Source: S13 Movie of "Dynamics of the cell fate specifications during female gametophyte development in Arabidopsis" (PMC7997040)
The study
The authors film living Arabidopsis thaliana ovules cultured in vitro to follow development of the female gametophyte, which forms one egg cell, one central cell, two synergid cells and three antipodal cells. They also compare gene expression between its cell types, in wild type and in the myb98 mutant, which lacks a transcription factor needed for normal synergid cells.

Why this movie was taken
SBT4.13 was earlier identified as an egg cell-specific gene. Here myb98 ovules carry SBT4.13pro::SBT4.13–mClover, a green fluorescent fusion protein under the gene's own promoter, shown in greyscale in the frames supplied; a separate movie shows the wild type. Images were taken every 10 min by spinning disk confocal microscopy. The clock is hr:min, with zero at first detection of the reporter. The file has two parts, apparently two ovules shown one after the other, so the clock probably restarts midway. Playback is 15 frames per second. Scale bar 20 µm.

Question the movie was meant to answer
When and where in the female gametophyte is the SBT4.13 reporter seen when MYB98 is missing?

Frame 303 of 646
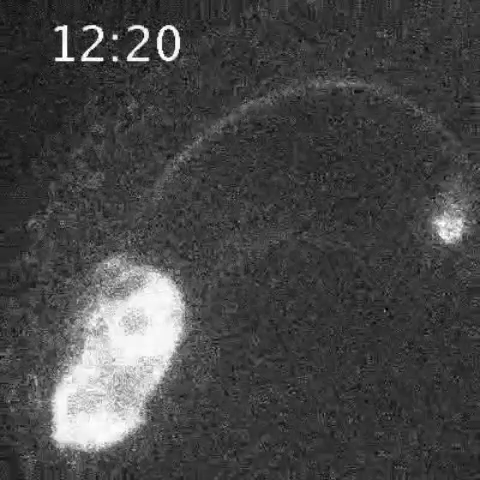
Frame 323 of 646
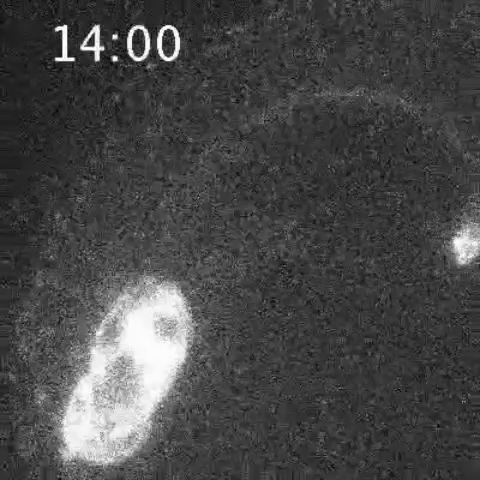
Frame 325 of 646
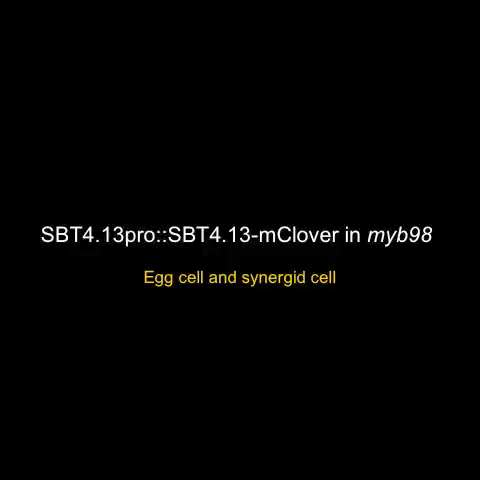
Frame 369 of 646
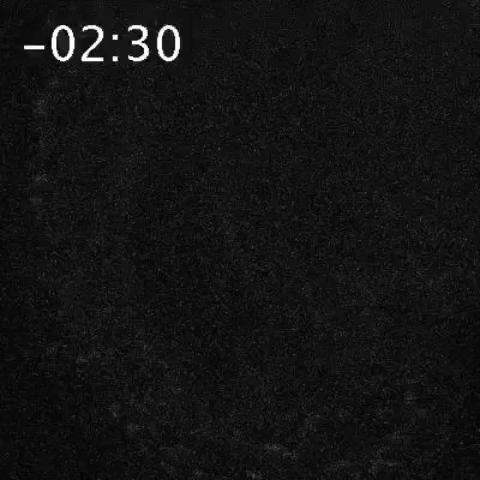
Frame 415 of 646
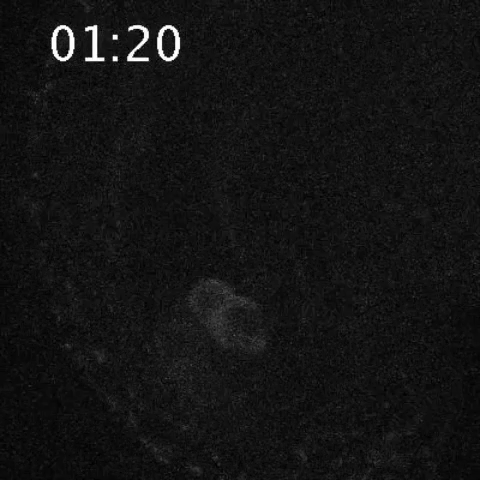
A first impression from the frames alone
The two ovules may show opposite cell polarity in cells on the synergid side. Seen: by 12:20–14:00 in ovule 1, a bright cell on the labelled synergid side has dense signal and a small round void at its chalazal end, with larger hollows toward the micropyle. In ovule 2 a dim pocket sits at the chalazal end of the bright cell from about 05:30 onward, with dense cytoplasm toward the micropyle. Established: egg cells usually have a chalazal nucleus and micropylar vacuole, and synergids the reverse. Inference: derepressing one egg gene may go with egg-like organization in one ovule and retained synergid-like organization in the other. The ovule with the possible egg-like cell is also the one with antipodal signal, so reporter spread and structural conversion might be graded together. Cell identity in ovule 1 after the label disappears is uncertain.

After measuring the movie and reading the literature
Opposite cell polarity in two ovules not shown
One ovule lacking MYB98 ends with a small dark spot near the inner end of its bright cell and the other keeps a dim pocket there, but the spots cannot be identified, shift over time and occur elsewhere too, so two opposite cell polarities are not shown, and the paper already reports wandering nuclei and disordered vacuoles in this mutant.

What fails comes first. The claim needs a nuclear or membrane marker, and the movie has none. I tested whether the small voids stand out from other hollows in the same cell. With random sites allowed the same search, they do not exceed the 95th percentile in either ovule. My earlier, more favourable comparison was biased.

The layouts the first reader saw are nonetheless in the images. In ovule 1 a round void about 4 µm wide lies on the chalazal side of the bright body, ranking among the top three voids in 5 of 14 late frames at 0.70-0.78 of its length, with changing hollows below. It is seen for about two hours before the clip ends. A separate egg with its own vacuole is visible beside this body until about frame 301, so the body is probably one synergid, or two overlapping. In ovule 2 a dim chalazal pocket is among the top voids in 15 of 30 sampled frames. A mid-cell void also appears in 12 of 30 and a micropylar-side one in 18 of 30.

These counts do not describe two opposite polarities. The chalazal fifth is dimmer than the micropylar fifth in 14 of 14 frames of ovule 1 and 28 of 30 of ovule 2, the same direction, though cell edges and saturation weaken that test. The first reader compared a compact void with a pocket, which may be different organelles. One measurement favours a difference: ovule 1's compact void is more chalazal on average than ovule 2's mid-cell void.

In myb98 movie S9, which has a nuclear marker, two nuclei in one ovule lie at 0.37-0.75 of the synergid mass over 34 readings, with vacuoles at both ends. S14 shows changing voids by eye; S11 saturates. I could not reproduce the wild-type contrast, because S8 was not corrected for ovule drift.

The paper already reports that myb98 nuclei move and lie more chalazally, that vacuole polarity is disturbed, and that this may mix egg and synergid behaviour. The antipodal link rests on one ovule per class. In Table 3, 13 of 44 myb98 ovules have antipodal signal, but 43 of 44 have synergid signal, and 2 of 36 wild-type ovules have antipodal signal alone with the egg.

My reading, at about 0.6, is that these two ovules show changing cell layouts of the kind already described. Since SBT4.13 enters the ER, nuclei and vacuoles may both look dark; which is which, and why, is untested.

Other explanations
(1) Lasting egg-like organisation in ovule 1 and synergid-like in ovule 2: ~0.1. For: late chalazal void over hollows in ovule 1; chalazal pocket in 15 of 30 frames of ovule 2. Against: ovule 2 also has micropylar-side voids in 18 of 30 and a mid-cell void in 12 of 30; the same axial brightness sign; ovule 1's layout seen for only ~2 h. (2) Different cells or depths: overlapping synergids or focal drift bring another cell into view after about frame 299: ~0.2, and may combine with the best explanation. For: the egg leaves the plane as the void appears; S14 looks different at its two displayed z planes. Against: no jump in the outline was seen. (3) The bright chalazal cell of ovule 1 is the egg: ~0.05. Against: a separate egg with its own vacuole lies beside it until about frame 301. (4) The compact voids are texture, noise or compression: ~0.05 for all of them, higher for single frames; the fair null permits it, recurrence in place speaks against.

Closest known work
PMC7997040 (source, opened): nearest; same mutant, moving and more chalazal nuclei, disturbed vacuoles, egg genes in synergids. Left over: only an untested link between polarity and reporter spread. PMC7037345 (opened at passages): SBT4.13 has an ER signal peptide and its GFP fusion is in vesicles, probably ER, so nucleus and vacuole may look dark; no gametophyte data. PMC10980338 (opened at passages): digest of work on F-actin and synergid polarity; no egg-like conversion. PMC9513470 (abstract only): tonoplast pump loss and gametophyte nuclear position. The source's refs 5-9 on nuclear position and fate were not opened.

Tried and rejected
Rejected as evidence: a check percentiles (searched maximum against unsearched sites), replaced by checks, which the voids do not pass; a check positions after frame 315 in ovule 1 and at 489-491 in ovule 2 (tracker moved to other hollows); weak LoG spots. First run of the null failed for ovule 2 on an empty mask and was repeated. Raw S8 versus S9 nuclear positions: not drift-corrected, with false detections in S8, so no wild-type contrast is claimed. S9 green hollows were not read as nuclei, because free GFP enters nuclei. S11 saturates. The top-ranked void alone had median 0.64 (ovule 1) and 0.69 (ovule 2), mixing different hollows, so it is not used for identity.

